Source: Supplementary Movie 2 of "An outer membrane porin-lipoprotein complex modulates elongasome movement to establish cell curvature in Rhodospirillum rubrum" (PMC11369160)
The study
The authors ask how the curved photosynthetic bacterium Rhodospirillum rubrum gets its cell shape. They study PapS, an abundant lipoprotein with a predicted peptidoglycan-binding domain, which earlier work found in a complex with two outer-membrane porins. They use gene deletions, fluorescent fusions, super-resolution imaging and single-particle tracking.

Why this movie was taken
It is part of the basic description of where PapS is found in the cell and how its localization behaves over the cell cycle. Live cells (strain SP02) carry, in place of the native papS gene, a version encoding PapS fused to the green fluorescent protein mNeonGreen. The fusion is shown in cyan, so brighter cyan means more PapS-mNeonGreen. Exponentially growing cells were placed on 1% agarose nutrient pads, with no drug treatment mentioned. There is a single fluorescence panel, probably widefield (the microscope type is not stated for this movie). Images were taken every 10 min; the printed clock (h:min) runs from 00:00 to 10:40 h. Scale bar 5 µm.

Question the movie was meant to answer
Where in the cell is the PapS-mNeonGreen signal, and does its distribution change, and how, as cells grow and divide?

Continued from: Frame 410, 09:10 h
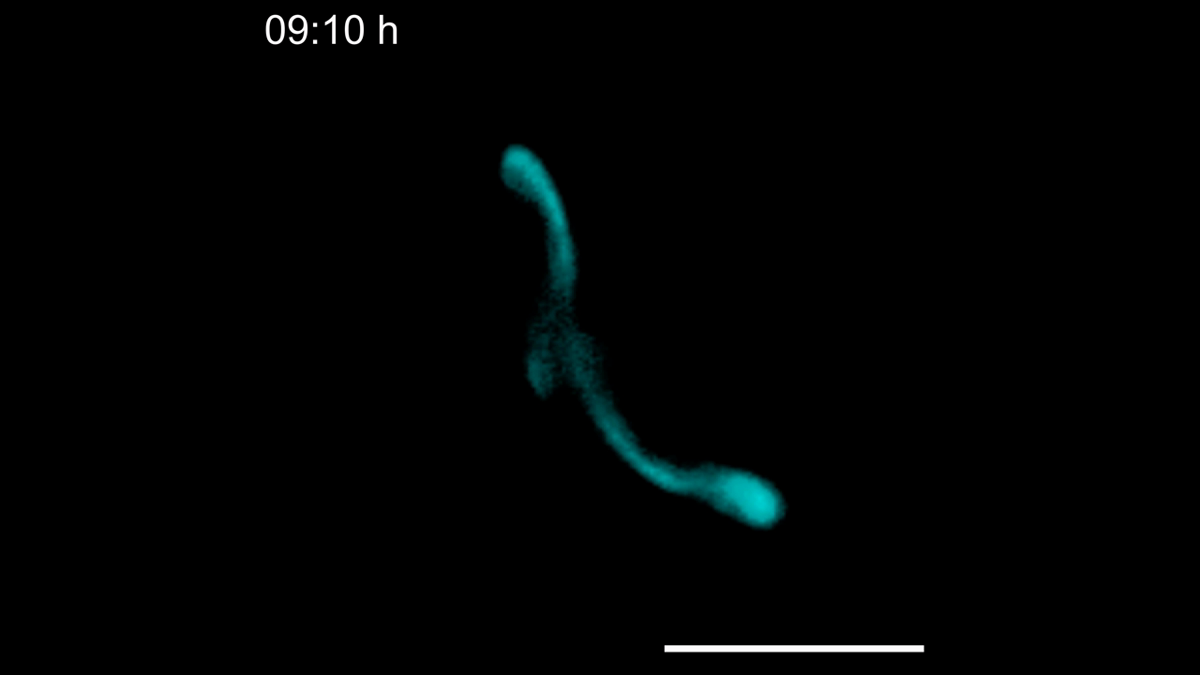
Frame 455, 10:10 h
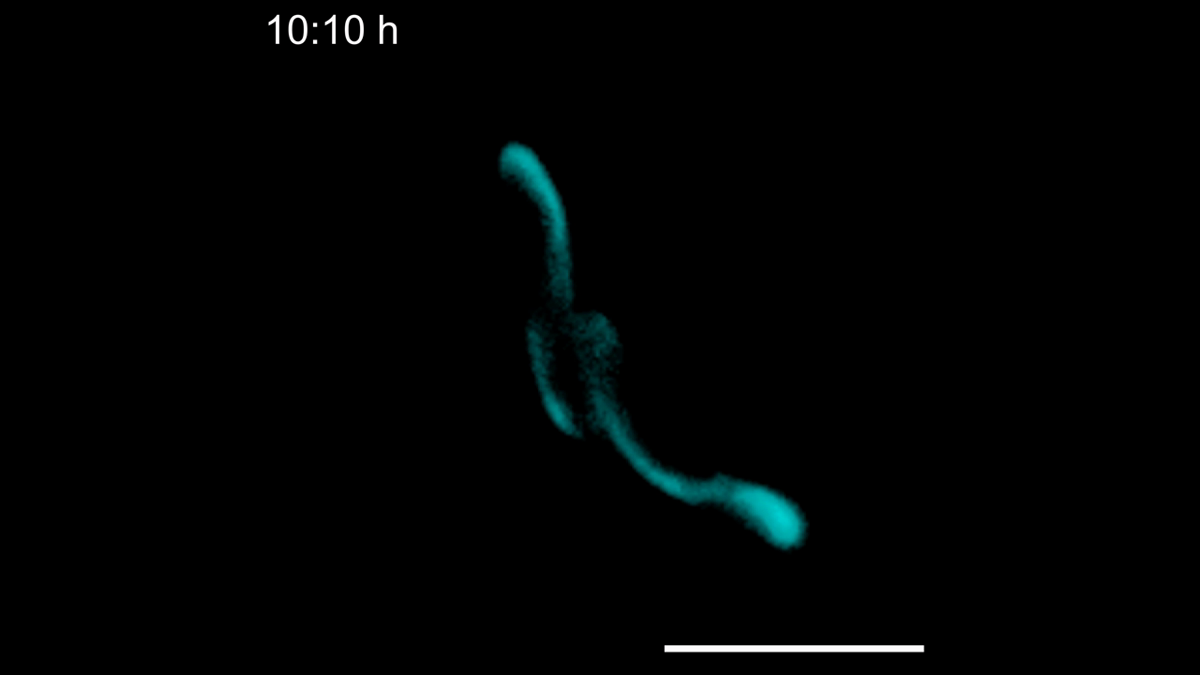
Both daughters keep elongating, by roughly 10-20% in 60 min, and their new ends slide further past each other, so the overlap roughly doubles to a little over 2 µm. The daughter without the bright cap is now rebuilding the helical PapS pattern in its younger half. The faint patch at its new pole brightens and lengthens steadily from 09:20, and by 10:10 it is a crisp arc about 2.5 µm long and nearly twice as bright relative to the cap. The arc follows that half's convex flank, opposite the older band, with a dim crossover between them. Newly made PapS is probably retained on the outer curve there; slight rolling or better focus may sharpen it.

The sister's new pole stays dim and diffuse, gaining at most a faint rim by 10:10, while its central band persists. Its polar cap stretches from about 1.2 to 1.5 µm and comes to lie along the convex flank of its bending end, so the cap too is taking the form of a band. The earlier suggestion that new poles fill slowly therefore needs qualifying: one sister acquires PapS within about 90 min of separation, the other lags. Curved flank and PapS still coincide, but which one sets the other remains open.

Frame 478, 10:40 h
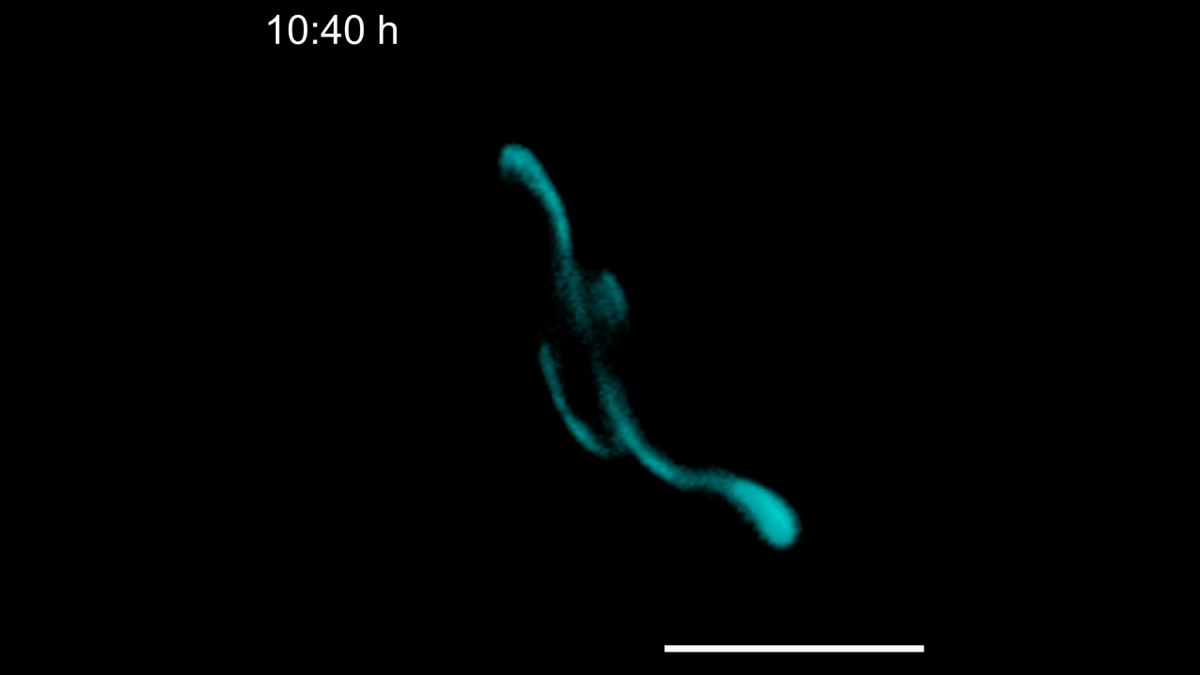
Both daughters keep growing, each by roughly 10% in 30 min, and their new poles slide past each other until they overlap by about 3.5 µm. The lagging sister, the one with the bright cap, is now restoring PapS polarity in its younger half: the faint rim at its new pole has become a distinct patch on the outer flank, separated from the central band by a dim crossover. This comes nearly two hours after separation. PapS is probably being newly delivered and retained there, although a slight roll could sharpen the patch.

In the other daughter, the arc stays about the same length and travels with the advancing pole, so most elongation seems to occur behind it, in or beyond the crossover.

Over one division, PapS therefore stays on the outer curve, old poles keep it, and new halves regain it at different speeds. Whether it shapes the curve or follows it requires the deletion mutants.

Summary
Rhodospirillum rubrum elongates as a curved, helical cell whose shape is held by its peptidoglycan wall. PapS, a lipoprotein probably anchored in the outer membrane and predicted to bind that wall, occupies a persistent zone rather than spreading over the surface. At 00:00, a cell about 5 µm long carries PapS-mNeonGreen along its outer curve and in a bright cap at one pole; the other pole is dim. Growth is slow until about 04:10. The dim pole gains PapS gradually from about 02:00, shows a distinct streak by 04:10, and growth then accelerates. By 07:20 the helical form is clear, and the streak and central band lie on opposite flanks, each convex locally. Between 06:40 and 08:20 the dim stretch between them widens from about 1.7 to 4 µm, roughly matching the length the cell adds. A PapS-poor neck forms there, near mid-cell, by 08:20, at roughly twice the starting length, and by 08:50 the daughters have separated. Their new ends then slide past each other. One daughter rebuilds an outer-curve arc by 10:10; its sister shows a distinct patch by 10:40. Fresh synthesis with local retention is the likely explanation, though new synthesis is not marked here.

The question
This movie answers the question partly. PapS-mNeonGreen lies mainly along the outer curve and at one or both poles, most strongly at one old pole (00:00, 04:10). During growth the pattern persists and extends: signal appears at the dim pole and follows the convex flank of the helix (07:20). At division PapS does not visibly gather at the neck (08:20), so new poles start dim and regain signal at different speeds (10:40). The location is clear. The study's three-dimensional reconstruction of an elongated cell (Supplementary Movie 1) also shows PapS as a ribbon following the outer side of the helix. The cell-cycle behaviour rests on one lineage and one division, and rolling or focus could alter the apparent flank. The brightest point keeps the same displayed level throughout, so each image is probably rescaled: brightening and dimming are relative to the cap, and total PapS cannot be read. Whether PapS causes curvature is not addressed.

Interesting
1. The bright polar cap stays at one old pole throughout, so only one daughter inherits it; after division it stretches along that end's convex flank. In the study's bleaching movie of a PapS-mCherry cell (Supplementary Movie 3), a bleached pole and the adjoining band stay dark for 15 min, so PapS there hardly exchanges, and a stable inherited store is plausible. Immobility alone does not show that wall binding holds PapS: in E. coli, OmpA stays immobile even without its peptidoglycan-binding domain [PMC3637615]. Following lineages of known pole age, and bleaching a cell without the binding domain, would test this.

2. In new halves, PapS first appears as a patch at or near the pole, separated from the older band by a dim crossover. This suggests local capture rather than extension of the band. Confidence is moderate, because in the three-dimensional reconstruction the ribbon appears faint and spread where it crosses sides, so a continuous track may look broken here. Three-dimensional imaging of dividing cells with pulse-labelled PapS would distinguish these.

3. The dividing neck and new poles are PapS-poor, and the sisters refill unequally. In E. coli, old porin also ends up at old poles, but new porin enters mainly at the septum [PMC11912417]; here the septal region stays dim. Fast envelope synthesis may dilute PapS, or the septum may exclude it. Depletion is fairly clear; its cause is not. Fluorescent D-amino acids, an outer-membrane dye and labelled FtsZ, followed over many divisions, would help separate these explanations.

